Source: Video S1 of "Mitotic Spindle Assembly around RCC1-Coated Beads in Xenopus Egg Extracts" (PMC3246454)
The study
The authors couple individual proteins to single porous glass beads about 10 µm across, as a substitute for chromosomes, and put them in metaphase-arrested cytoplasmic extract of Xenopus laevis eggs to test what each contributes to spindle assembly. RCC1 is the chromatin-bound exchange factor that loads the small GTPase Ran with GTP.

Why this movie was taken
It compares two bead types side by side over the same interval. Left: a bead coated with RCC1 only (green, Alexa Fluor 488 streptavidin). Right: a bead coated with chromatin (blue, Hoechst DNA dye). Red in both panels is rhodamine-labelled tubulin, which reports microtubules. Beads can be slightly autofluorescent. The extract was supplemented with 8–10 µM wild-type Ran. Live wide-field fluorescence; a printed clock runs from 0 to 38 min over 78 frames (about 30 s apart if evenly spaced). No scale bar is visible in the frames supplied; the bead diameter gives an approximate scale.

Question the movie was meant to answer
What are the form and size of the microtubule structure around each bead, and how do bead and microtubules behave over time?

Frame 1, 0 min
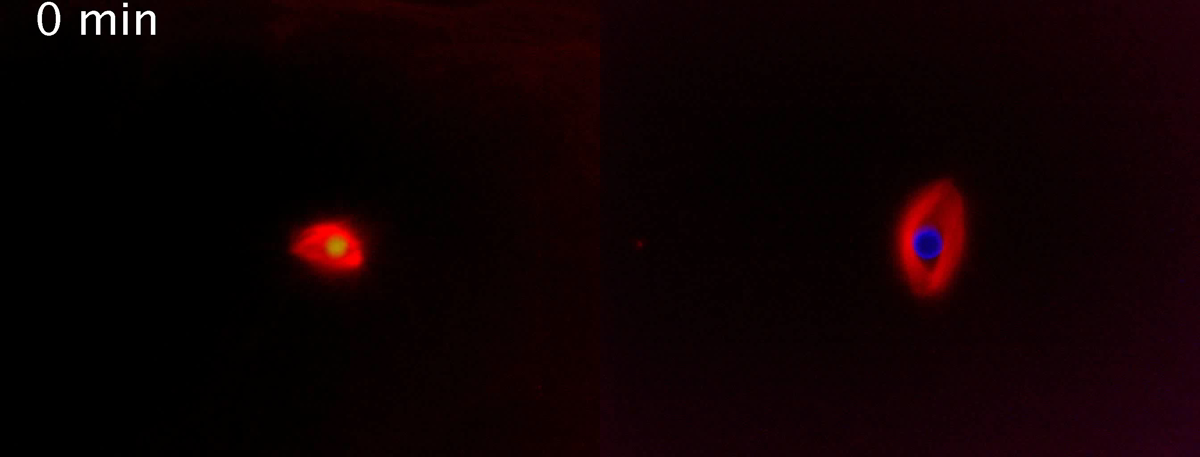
Metaphase egg extract supplies tubulin, motors and assembly factors, and each bead stands in for a chromosome. Around real chromosomes, RCC1 loads Ran with GTP, and from other work RanGTP frees factors such as TPX2 from importins, so microtubules nucleate and stabilise nearby. Motors such as dynein and kinesin-5 then sort and focus them into a bipolar spindle without centrosomes (PMC10284841). Chromatin also carries other activities, such as the Aurora B complex and plus-end-directed chromokinesins that can hold it near the equator. Kinetochores are not essential, since DNA-coated beads lacking them form bipolar spindles in mouse eggs (PMC2664963). The RCC1 bead strips this down to the Ran signal, testing whether that signal alone can build a spindle, set its size and keep its cargo centred.

Both beads have already organised microtubules, so clock zero is not the start of assembly. The chromatin bead sits roughly midway between two tapered poles, with bundles bowing around it in a spindle about 35–38 µm long if its bead is 10 µm across. The RCC1 bead has a dense array, shorter on screen, drawn to a point on one side and blunter on the other, where a second focus may be forming. The bead lies nearer the blunt end. RCC1 therefore supports microtubule assembly and some focusing here, but one frame cannot tell whether this asymmetry is stable or passing. The two beads also look unequal, about three to two in diameter, so sizes compared through them are approximate.

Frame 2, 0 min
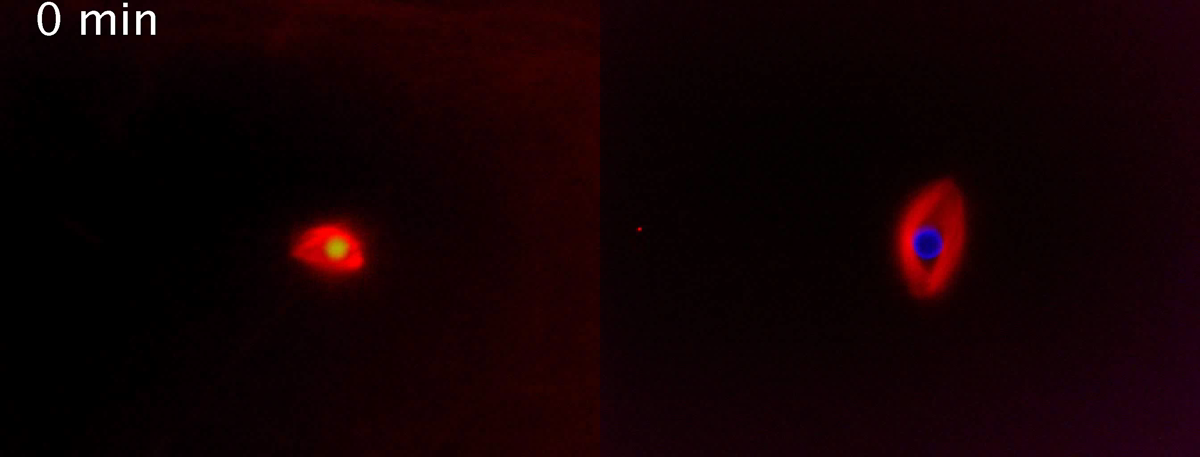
Neither structure visibly reorganised over this step, probably about 30 s. The chromatin bead still sits between two tapered poles in a spindle of unchanged length. The RCC1 bead keeps its short array, with the bead near the blunt end and the same dense corner of microtubules beyond it, so the asymmetry was not a single-frame accident, although the interval is too short to call it stable.

Holding still does not mean the microtubules are static. In metaphase egg extract, from other work, individual microtubules turn over within tens of seconds to a minute or so, and many also slide toward the poles. Both arrays are therefore probably being renewed, with nucleation near the bead balancing loss, while motors keep the ends gathered. Bulk tubulin signal cannot show that turnover directly. The brighter haze around the RCC1 array is diffuse and more likely an illumination or focus change than new assembly.

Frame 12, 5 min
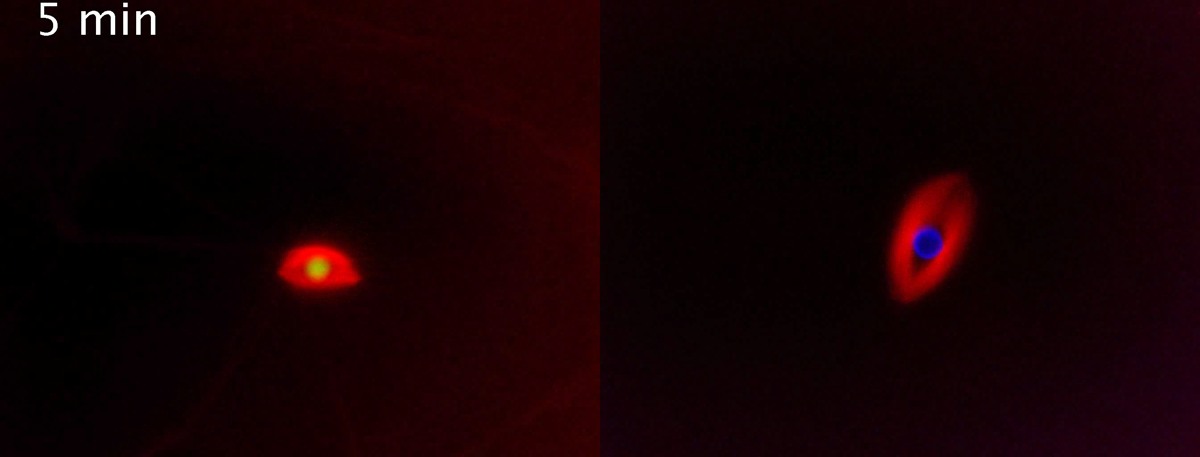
The RCC1 array is becoming bipolar, so the Ran signal, with the extract's own motors, can apparently build a second pole without chromatin. The blunt end drew out into a point, mostly after about 3 min, and the array lengthened by a few micrometres, to between 35 and 40 µm judged from the bead. The bead is now about midway between the poles, but its movement relative to them has not slowed, so it may be passing through the middle and not settling there. Most of the change came from the array extending on the short side, with a smaller approach to the original pole. Kinesin-5 sliding antiparallel microtubules apart and dynein gathering their minus ends probably drive the lengthening and focusing.

The whole RCC1 structure also drifted. Faint tubulin strands run from the array into the surrounding extract. One was already there within the first minute and more are visible now, but whether they pull on the array or merely accompany flow is unclear.

The chromatin spindle lengthened by roughly 15 to 20%, tilted by about 15° and kept its bead central, though tipping into the focal plane could contribute to the apparent growth.

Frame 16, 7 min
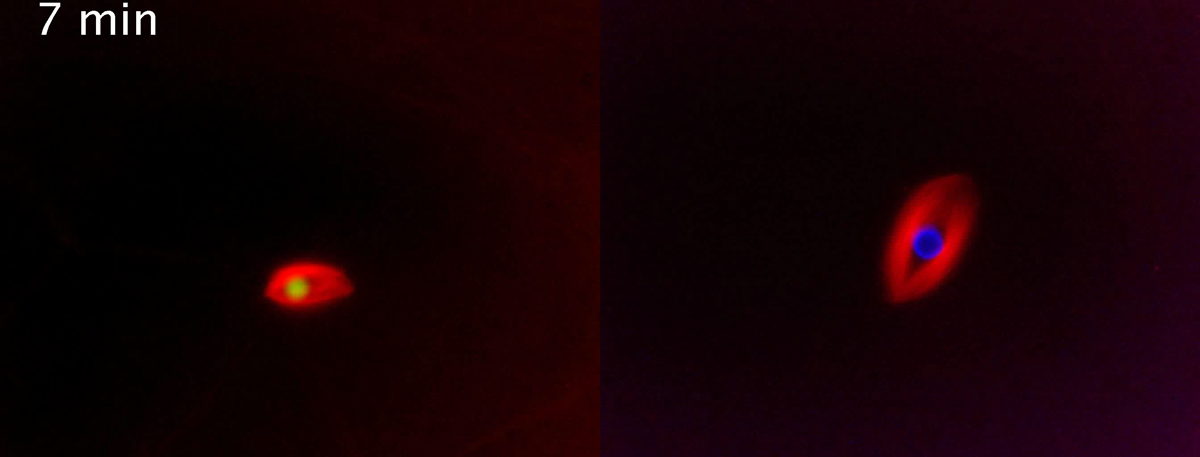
The RCC1 bead is sliding off centre inside its own spindle, so RanGTP has supported two poles here but is not keeping the bead midway between them. Its central position at 5 min was a passage through the middle. It approached one pole steadily, from about 17 to 13 µm judged by bead size, as the other half lengthened to about 24 µm and overall length changed little.

The bead moved relative to both poles, in the direction the whole array drifted along its axis, so drift alone cannot explain it. Minus-end-directed pulling by dynein, or coupling to poleward flux, could carry it. Microtubules growing in the lengthening half could equally push it. Its speed, roughly 2 µm per minute, resembles flux rates reported in egg-extract spindles, which does not separate these.

The chromatin bead stayed midway in a spindle of similar length, consistent with chromokinesins or other chromatin factors opposing poleward forces, though this comparison does not identify them.

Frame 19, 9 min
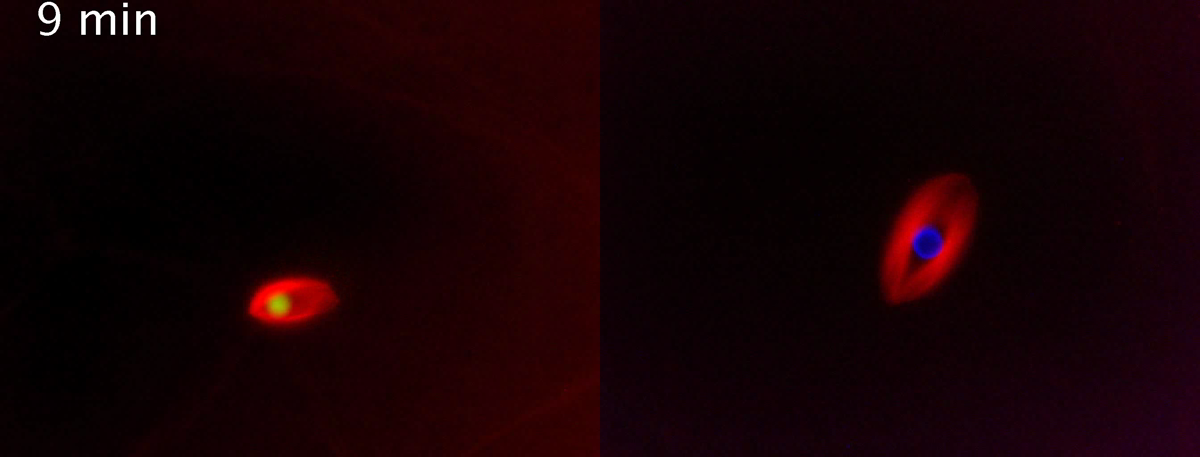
The RCC1 bead has nearly stopped closing on its pole while staying clearly off centre. It gained at most about 1 µm, against about 4 µm over the preceding interval, and sits roughly 13 µm from the near pole and 26 µm from the far one. Whatever carries it poleward may be meeting resistance from dense microtubules near the focus, though a pause is equally possible.

The tubulin signal in the longer half has thinned in its core behind the bead, leaving bundles along the edges. Because the bead carries the RanGTP source, nucleation and stabilisation would be expected to shift with it, although a focus change could also hollow the core.

The whole RCC1 spindle moved about 10 µm, obliquely to its axis, and tilted slightly. That is much faster than the bead's internal motion, so this is probably extract flow or pulling on outside strands rather than poleward transport.

The chromatin spindle kept its length and centred bead.

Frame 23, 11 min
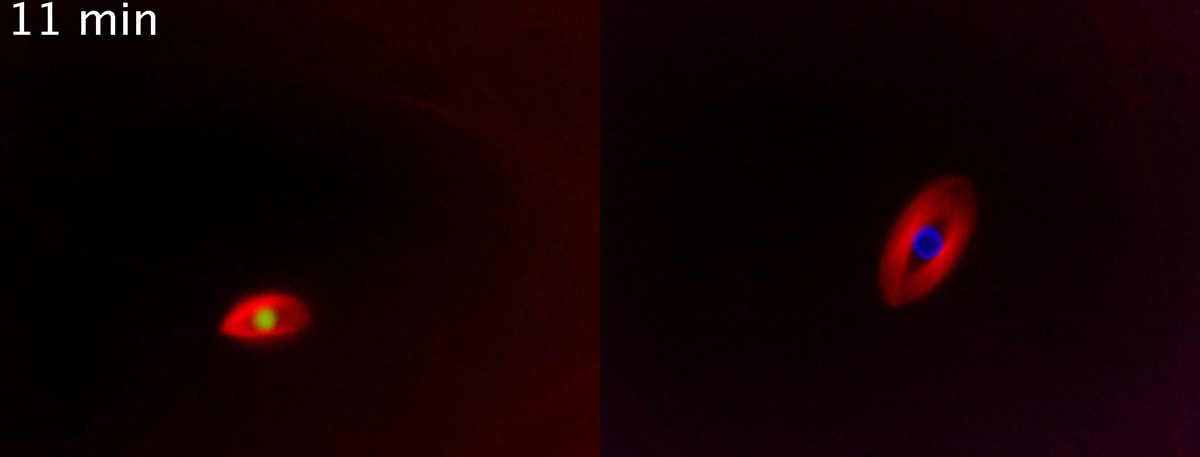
The RCC1 bead has reversed and is moving back toward the spindle middle, so it was not trapped at the pole it had approached. Over about 2 min its distance from that pole grew from about 13 to 19 µm and the far side shrank from 26 to 20 µm, while overall length barely changed. After a brief hesitation the motion sped up to roughly 4–5 µm per minute.

The tubulin balance has changed with the direction. The half the bead is leaving, dimmer beside the bead at 9 min, is now the brighter one, and the half it is entering has dulled. Microtubules built on the short side while the bead waited there may push it away. A tug of war, with dynein-like pulling winning first toward one pole and then the other, is possible, although the pull would then come from the dimmer half. The array could also be drawn past a lagging bead, since it is still drifting with the near pole leading. That pole has sharpened and the far one has rounded, so microtubules are also being regathered.

The chromatin spindle kept its bead central, showing no comparable excursion.

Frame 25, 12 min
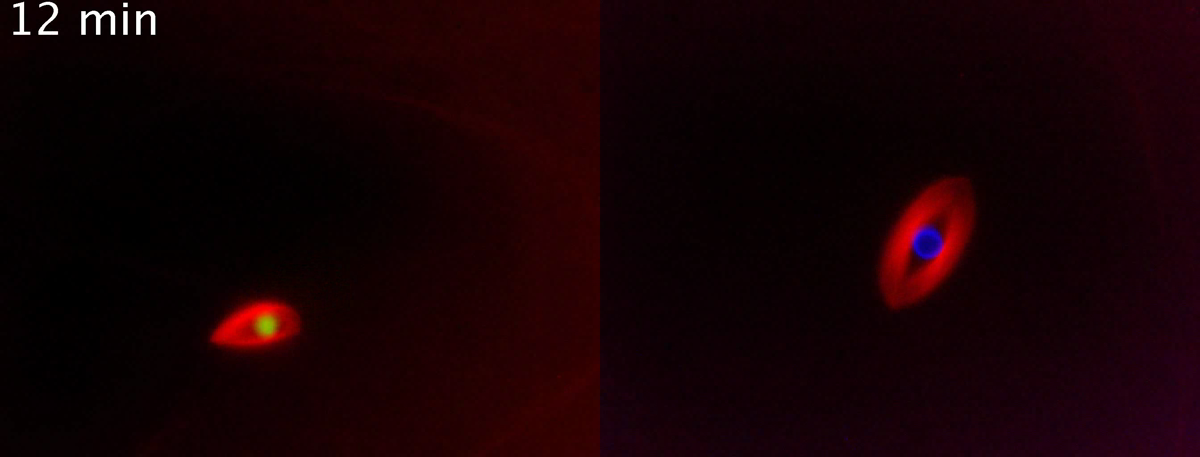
The RCC1 bead has crossed its spindle's midpoint and is now heading for the opposite pole, so what looked like recentring was a passage through the middle. Over about 1 min its distance from the sharp, leading pole grew steadily from about 20 to 25 µm, while the distance to the blunt pole fell from about 20 to 15 µm, with overall length unchanged. RanGTP production alone apparently supplies no reliable restoring force at the equator.

The bead shares the array's sideways drift but barely moves along the spindle axis, while both poles advance about 4 µm. This fits microtubules being drawn past a weakly held bead. Pushing from the half behind it, or dynein-like pulling toward the blunt pole, offset by drift, would look the same. The half the bead is leaving carries the stronger tubulin signal, mainly in bundles along its edges around a thinner core, and the half ahead is duller, so the bead is again moving away from the denser microtubules.

The chromatin spindle kept its length and central bead, consistent with stronger or better balanced coupling to its microtubules.

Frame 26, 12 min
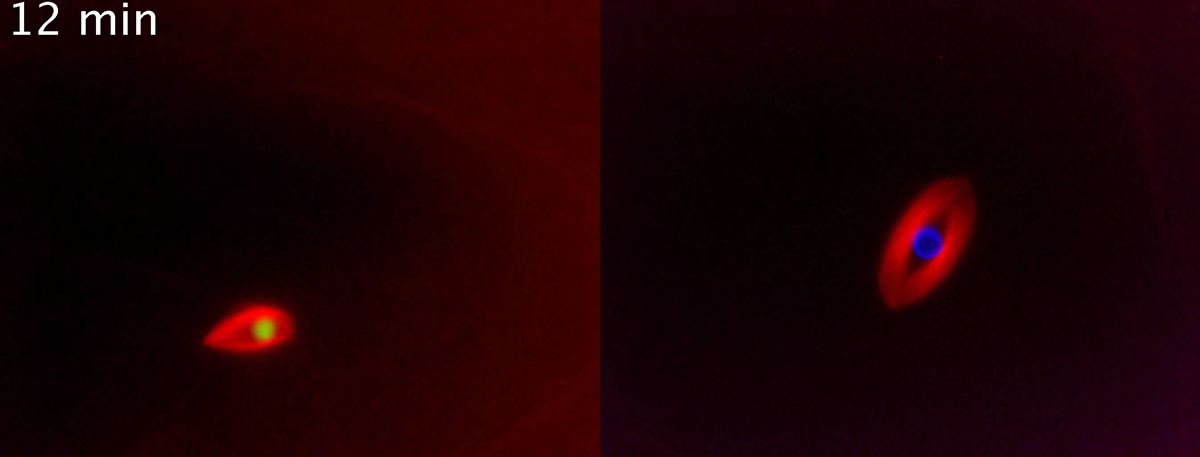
The RCC1 bead is still slipping toward the blunt pole. It now sits roughly 13–14 µm from that pole and 26–27 µm from the sharp one, close to a mirror image of its position near the other pole at 9 min. The step is only 1–2 µm, near the limit of measurement, but it continues the earlier direction. Both poles again advanced along the axis by more than the bead did, which fits microtubules being drawn past a weakly coupled bead; dynein-like pulling toward the blunt pole remains possible.

The microtubules bow around the bead and close behind it in a rounded cap, while the longer half tapers to its focus. The two poles therefore remain unequally gathered, although overall length has hardly changed. The general rise in tubulin haze across the surrounding extract looks like illumination or focus rather than new assembly.

The chromatin spindle and its central bead did not visibly change.

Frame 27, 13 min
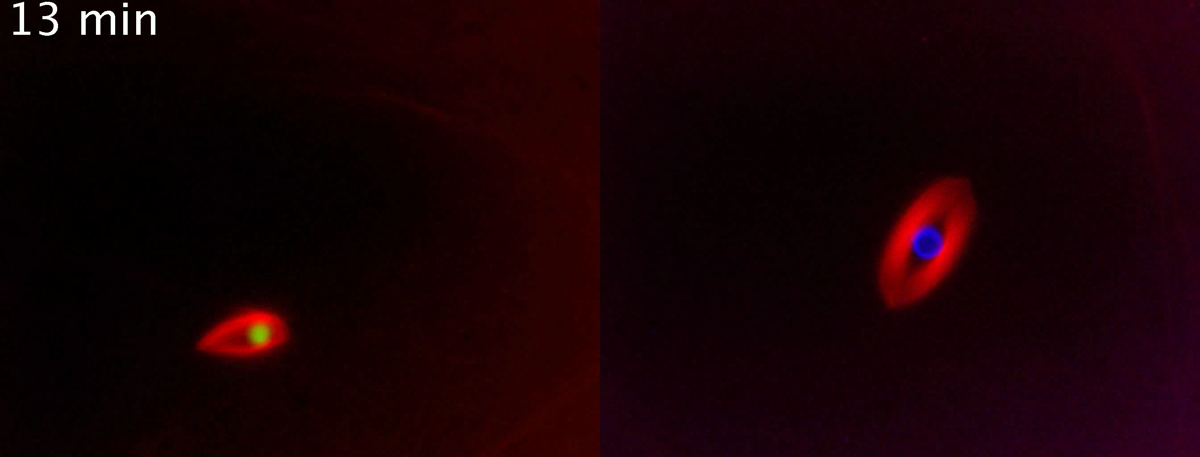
The RCC1 bead has almost stopped slipping within its spindle and is now carried along with it. Both poles and the bead moved about 2–3 µm in nearly the same direction. The bead remains about 13 µm from the blunt pole and 27 µm from the sharp one, with any residual slip too small to measure reliably. The bead may now be bearing against the rounded cap of microtubules behind it, much as it stalled near the other pole at 9 min. A temporary balance of forces would look the same.

In the longer half, tubulin signal is lower along the core and stands out in bundles along the edges. Reduced local nucleation behind the displaced RanGTP source could contribute, but the surrounding haze also fell, so the clearer hollow may be partly optical. That fall supports reading the earlier rise in haze as illumination or focus rather than assembly.

The chromatin spindle holds its length and central bead.

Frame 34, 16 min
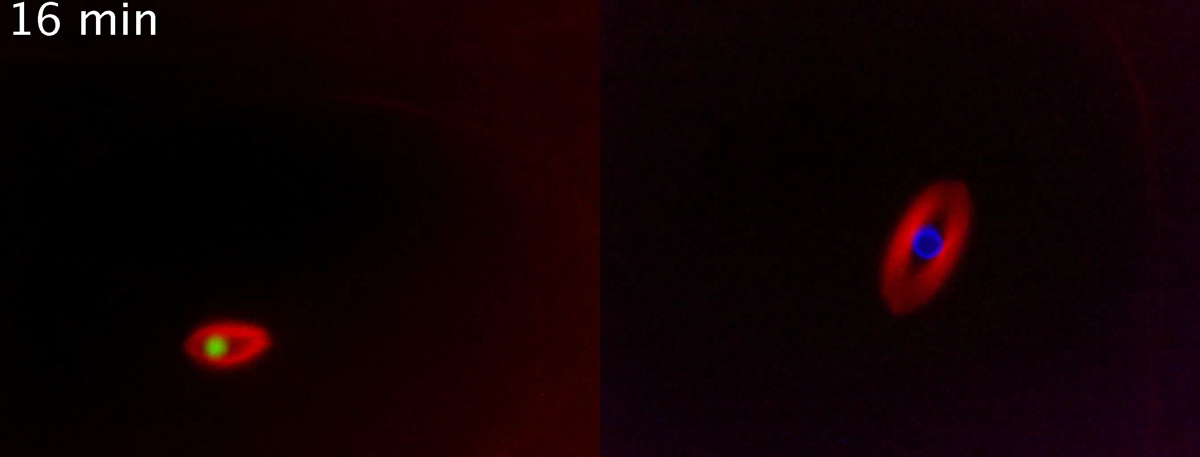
The RCC1 bead has reversed again and crossed its whole spindle. It paused near the blunt pole until about 14 min, then moved at roughly 5–6 µm per minute to sit about 13 µm from the leading pole and 23–24 µm from the other. It was at that distance from the leading pole at 9 min, but it is still closing now, so it has made most of one oscillation in about 7 min.

The bead now outran both poles, moving about 19 µm while they drifted 6–8 µm the same way. My earlier preference for microtubules being drawn past a lagging bead cannot explain this leg. The bead left its stall as the cap beside it became brighter than the vacating half, and tubulin signal beside the bead is now about 1.7 times stronger behind it than ahead. Microtubules growing or sliding outward in the half behind may therefore push it. In a companion movie of a single-poled RCC1 array, the bead moves ahead of its trailing microtubules with none visible in front to pull on. Dynein-like pulling toward the near pole remains possible.

The spindle reshapes with its cargo: the approached pole became rounder, the vacated one drew in and tapered, and overall length fell slightly. The bead probably props microtubules apart, leaving motors to focus the freed end.

The chromatin bead stayed central throughout.

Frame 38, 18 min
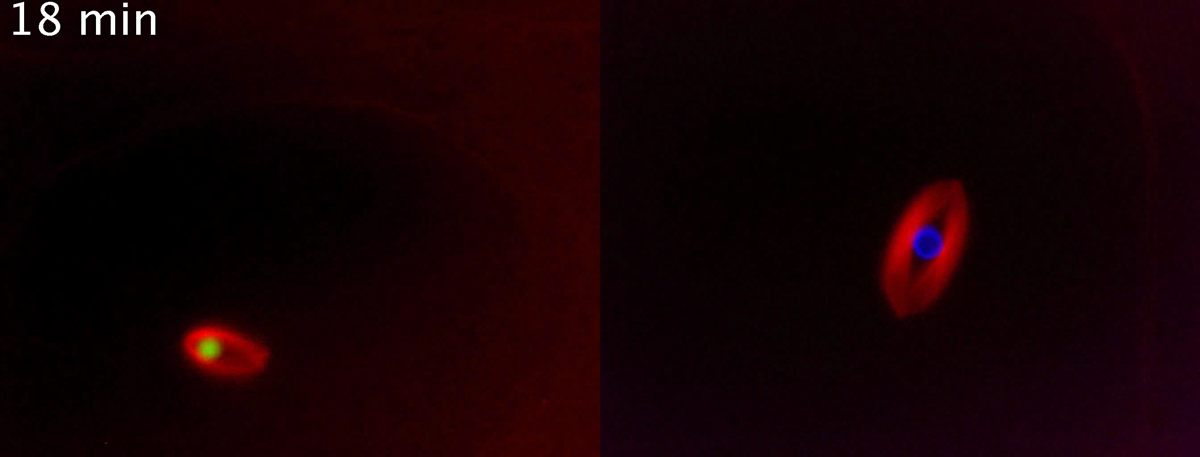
The RCC1 bead has slowed to a stall beside the leading pole, and its spindle is rebuilding around it. The bead closed from about 13 to 10–11 µm from that pole, mostly within the first minute, then held there with overall length nearly unchanged. It has stalled near a pole before, probably where crowded microtubules resist further approach.

Microtubule mass now follows the bead. At 16 min the vacated half carried strong tubulin signal and the cap ahead of the bead was dim; by 18 min the cap is bright and the vacated half has dimmed, with a hollow core. That fits the relocated RanGTP source promoting nucleation and stabilisation locally while distant microtubules turn over, with a lag of one to two minutes. From other work, microtubules in egg-extract spindles last only about 20 s on average (PMC5814149), so such rebuilding is easily fast enough. The far half tipping out of focus could contribute, since the spindle also pivoted about 20°, its vacated pole swinging around the bead end.

The chromatin spindle kept its length and central bead.

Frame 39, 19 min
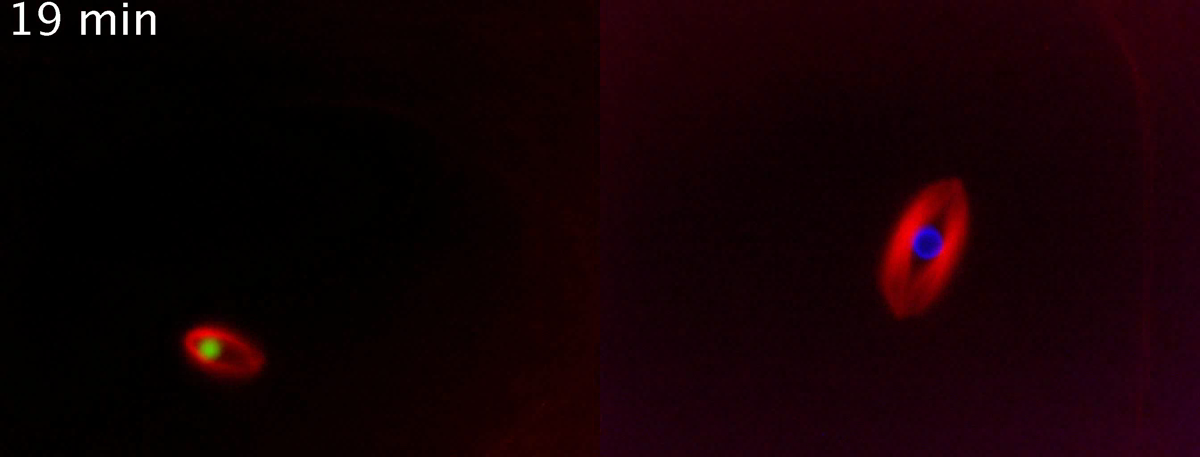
The RCC1 bead stays stalled about 10–11 µm from the pole it approached, with no measurable movement over this step, so poleward force and resistance remain roughly balanced there. The vacated half has at most drawn in slightly, by about 2 µm, and its blunt end has tilted a little further in the direction of the earlier pivot. Slow microtubule loss far from the RanGTP source, with motors gathering what remains, would fit. However, the change is close to the measurement limit, and the fall in surrounding haze could hide a faint tip.

The hollow core and edge bundles persist in that half despite the darker background, so stray haze did not create them, although focus still could. The cap around the bead remains bright, consistent with continued local assembly.

The chromatin spindle keeps its length and central bead. Haze rose around it while falling around the RCC1 spindle, which points to illumination rather than changed assembly.

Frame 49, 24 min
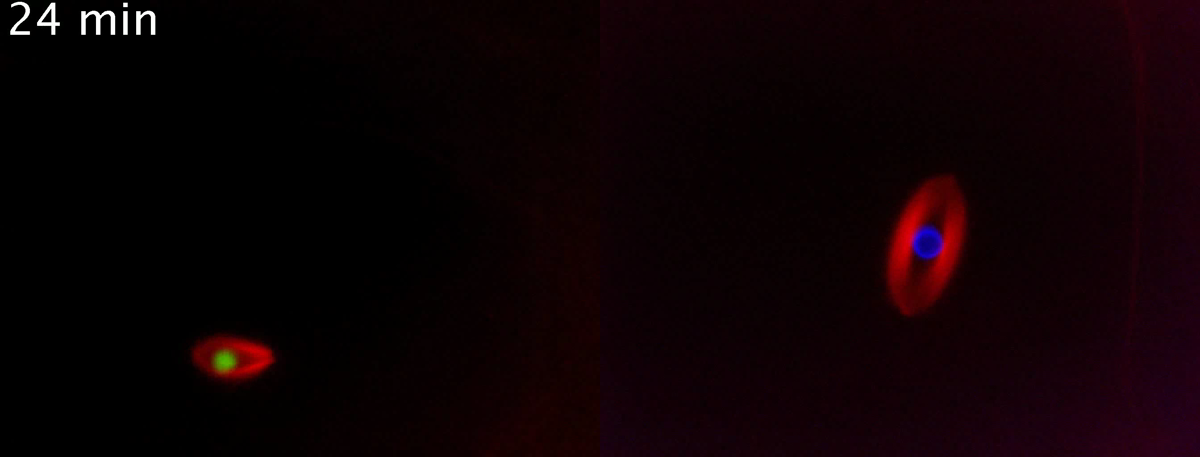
The RCC1 bead has swept across its spindle and most of the way back, so the stall at 19 min was only a pause. It left the pole within about half a minute, crossed the middle near 20 min and by 21 min sat about 12 µm from the opposite pole, travelling at roughly 5–7 µm per minute. It held there for a minute or two, then reversed, and is now about 14 µm from its starting pole and 21 µm from the other. The poles shifted by 6–9 µm, mostly because the array pivoted back by roughly 15–25°, and the bead's travel along the axis was larger, so drift cannot explain either leg.

Tubulin signal trails the bead. The cap beside the stalled bead had become the brighter half as it left, and that half stayed brighter behind it to 21 min. The new cap then brightened by 22–23 min, before and during the second reversal, and that half is brighter now, drawn to a point. The bead thus twice moved away from the denser half, as expected if microtubules newly built around the stalled RanGTP source push it off. Alternating pulls by dynein remain possible, but they would have to come each time from the dimmer half.

The chromatin spindle rotated slightly with its bead still central.

